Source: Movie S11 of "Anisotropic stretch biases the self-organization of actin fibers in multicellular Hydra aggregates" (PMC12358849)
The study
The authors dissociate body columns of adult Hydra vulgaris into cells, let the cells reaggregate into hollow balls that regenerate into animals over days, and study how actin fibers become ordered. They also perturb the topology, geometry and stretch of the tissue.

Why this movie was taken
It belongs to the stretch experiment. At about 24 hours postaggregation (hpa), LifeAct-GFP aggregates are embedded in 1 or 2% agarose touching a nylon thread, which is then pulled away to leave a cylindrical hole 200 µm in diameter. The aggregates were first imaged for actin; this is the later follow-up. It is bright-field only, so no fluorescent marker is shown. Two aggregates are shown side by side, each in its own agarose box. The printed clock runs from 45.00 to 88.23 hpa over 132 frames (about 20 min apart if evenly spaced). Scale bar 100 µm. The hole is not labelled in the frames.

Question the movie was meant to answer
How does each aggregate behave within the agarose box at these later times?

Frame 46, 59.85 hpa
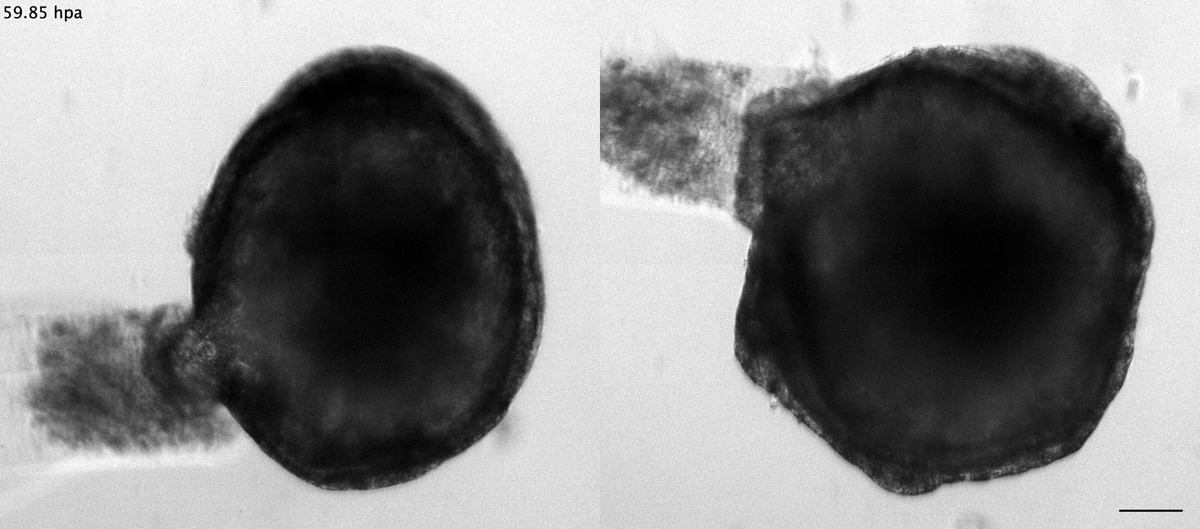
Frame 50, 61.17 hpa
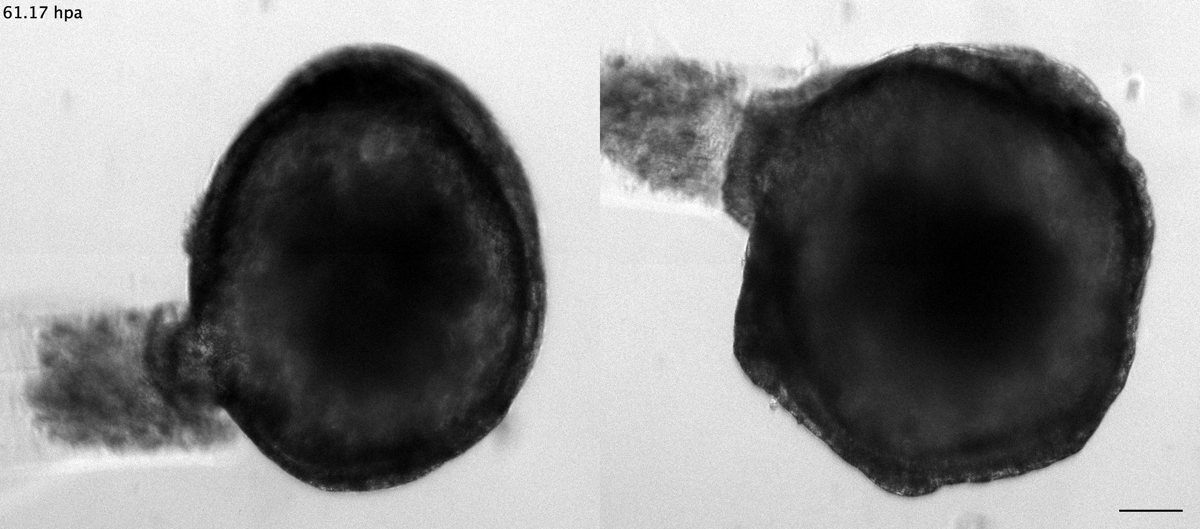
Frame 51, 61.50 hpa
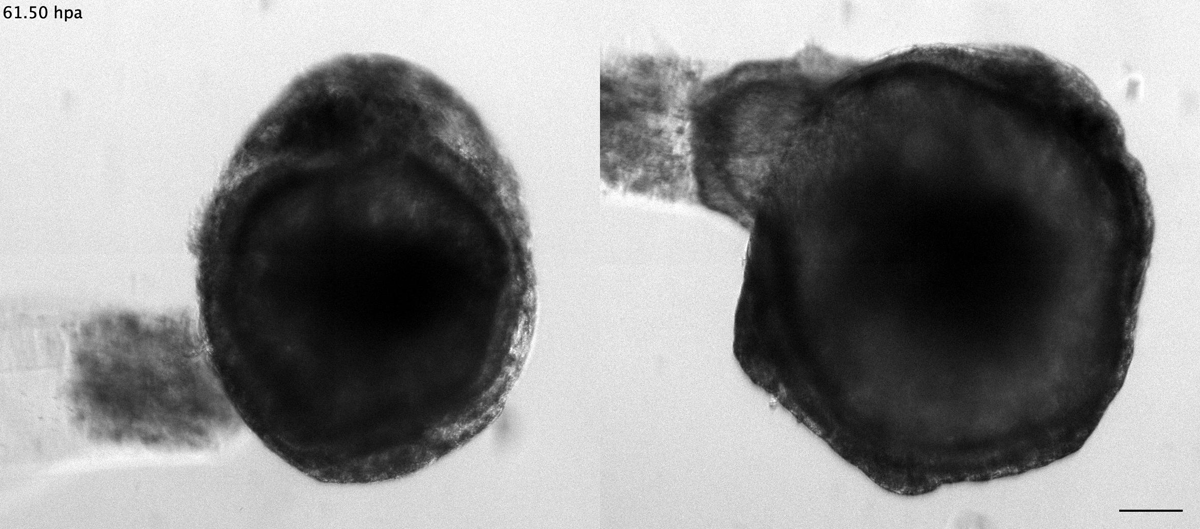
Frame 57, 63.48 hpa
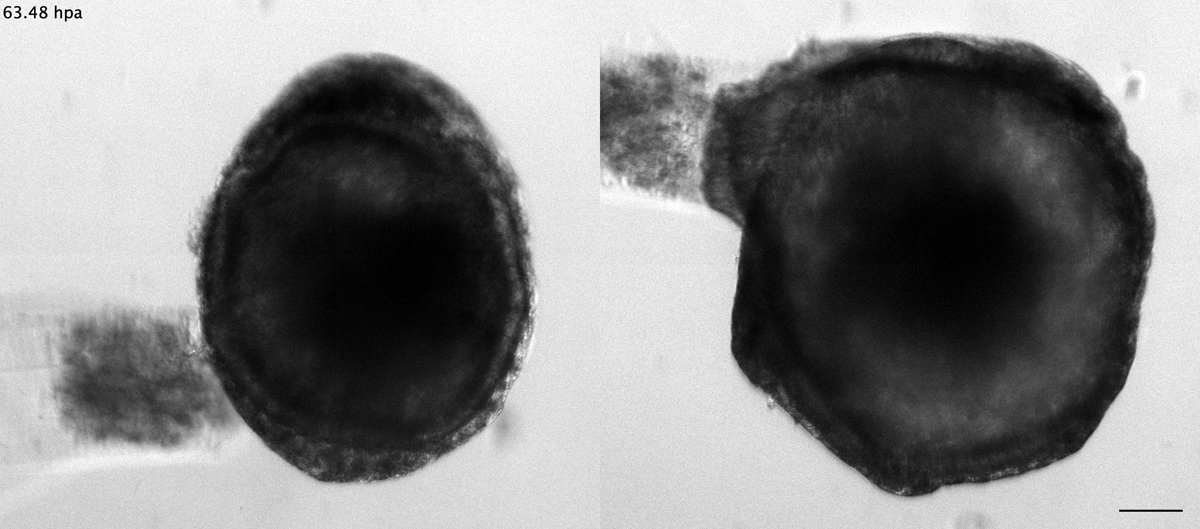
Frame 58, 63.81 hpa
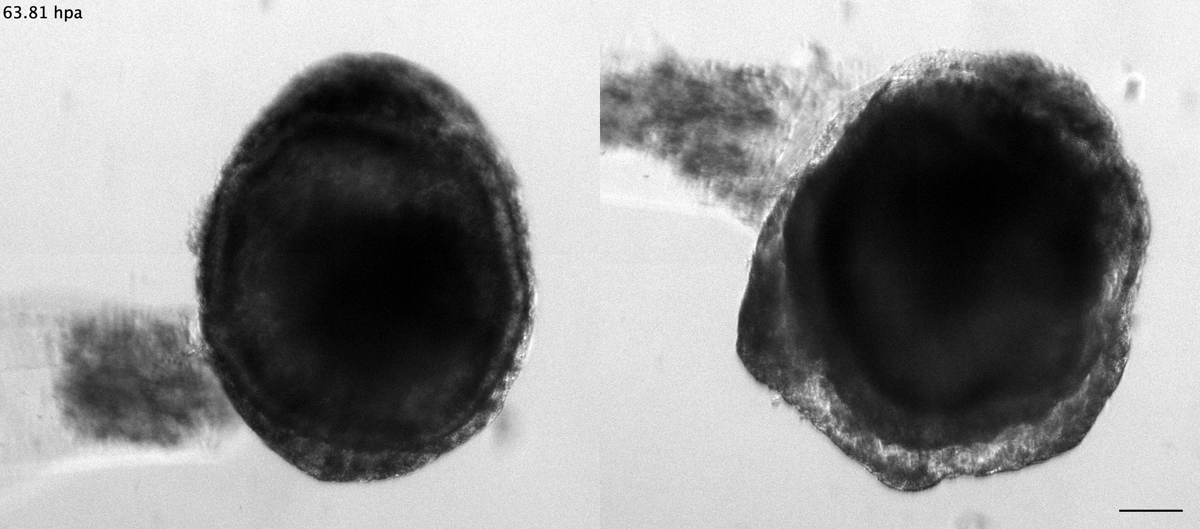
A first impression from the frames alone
Fine streaks appear in the stretched dome and seem to fan out from its neck. Seen: when the dome is extended and passes more light (clearest at 61.50 hpa, fainter at 60.84 and 62.16-63.48), its face carries fine, roughly parallel lines along the direction of extension, and oblique streaks run into the body behind the neck. Similar faint texture returns near the neck in later domes (about 74-75 hpa). The notes treat the dome as a smooth-walled pouch. Established: Hydra epithelia carry parallel basal actin fibers, and the study asks how these become ordered. Inference: the streaks could be fiber bundles, cell rows or wrinkles aligned by local stretch, visible without a marker. The contrast is weak, so debris, agarose scratches on the hole wall or compression could mimic it.

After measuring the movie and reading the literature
Faint dome streaks do not fan from neck
In one unstained Hydra cell ball squeezed into a hole in gel, faint streaks in the bulge lie only loosely along the stretch, and the texture behind the neck runs mostly across the stretch instead of fanning out; the trustworthy stretch alignment is the one the authors already measured with an actin marker.

The decisive test, LifeAct in the same dome, cannot be run: no fluorescence of this aggregate at these times is provided. What follows is about orientation in one aggregate, not about fibers.

The question was whether tissue pushed into the hole shows, without a marker, streaks that follow the stretch and fan out from the neck. Texture is there. When the dome extends it thins, passes light and shows fine structure, as does the shell behind it. The dome pumps in and out, so only five frames of the stated interval are well extended.

Inside the dome there is a weak bias in the first episode: 4 of 5 frames exceed an isotropic null, but at +18 degrees on average against a hole axis near -8. In the later episode 0 of 7 do. Moderate injected streaks are recovered, faint ones are not, so strong alignment is excluded and weak alignment is not. Debris in the hole has a similar bias, and dome texture matches too poorly between frames to show that it belongs to the tissue.

Behind the neck the measurement goes against the claim. Texture lies within 20 degrees of vertical, roughly across the protrusion, in 11 of 12 extended frames, 8 of them above the null, and in 6 of 7 retracted ones. A fan-like index appears in 0 of 12 frames at the chosen centre and in 3 of 48 frame-centre pairs. Limits: the index is small, the signal weakens away from the body wall, and the upper shoulder is oblique in the later episode, vertical in 2 of 7 frames. So 'no fan' is firm; 'a transverse band' is not. The texture shifts between consecutive frames like tissue, and camera columns are too faint to make it. Cell or fold texture on a curved shoulder is my inference; foreshortening alone fails at the top margin.

In LifeAct Movie S10 the same kind of measurement finds plain alignment: neck coherence rises from 0.03 to 0.33 and centre to 0.40, near the protrusion axis. But Movie S12, without a hole, also reaches 0.25 in one window, so coherence near 0.2 is not a signature of stretch.

The authors report and plot stretch alignment with markers: 16 of 17 necks within 30 degrees, with elongated cells, and further protrusions in Fig. S8. They use Movie S11 only for movement. What is left as new is an unnamed, mostly transverse texture behind one neck. Imaging actin in both layers of a late dome would settle it.

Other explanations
Actin bundles or elongated cells aligned by stretch. For: S10 LifeAct aligns near the axis (neck coherence 0.03 to 0.33, centre 0.40) and the paper shows elongated cells there. Against: dome bias about 26 deg off axis, 0 of 7 later frames above null; shoulder transverse. 0.2 for the dome; 0.05 for the shoulder.
Transverse endodermal fibers or circumferential wrinkles at the shoulder. For: near-vertical in most frames, extended and retracted. Against: no marker; S10 ectodermal actin at the shoulder is axial; upper shoulder oblique later. 0.15.
Wall or neck edges leaking into the shoulder window. For: strongest signal in the lower window near the wall. Against: 12/12 by angle after a 20 px shift inward, although weaker at 35 px. 0.2.
Debris or scratched agarose over the dome. For: plug shows a similar bias; dome texture matches poorly between frames (best NCC 0.17-0.28), so its attachment to tissue is undecided. Against: zero-shift match is also low (-0.04 to +0.21). 0.15 for the dome.
Camera columns. Against: a check. Under 0.03.

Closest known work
Nearest: PMC12358849 (opened, source): same experiment, with actin and cell elongation along the protrusion shown by fluorescence. What is left as new is only an unmarked, mostly transverse bright-field texture behind one neck.
PMC11925399 (opened, passages): strain focusing at actin foci in regenerating Hydra fragments, 'doming', and cells away from the focus contracting along the fibers; fragments, no agarose hole, LifeAct.
PMC8664257 (opened, passages): inflation stretch and Wnt3 in spheroids in open agarose wells; bright-field used for size only.
PMC11740953, PMC9349251 (abstracts only): compression or grafting constraints on Hydra actin or polarity.

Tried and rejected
Fixed dome window in retracted frames: dominated by the rim. Fan test: came out against the fan, index small. Camera columns: present, too weak. Foreshortening as sole cause: fails at the top margin. Comparison with the thick-walled deflated phases: window holds the inner rim, 52-62 deg. Smaller aggregate, windows placed by eye: dome -56 and -39 deg, shoulder -50 and -61 deg; small, edge-dominated and not interpretable, neither support nor refutation. LifeAct of the same dome: not provided.

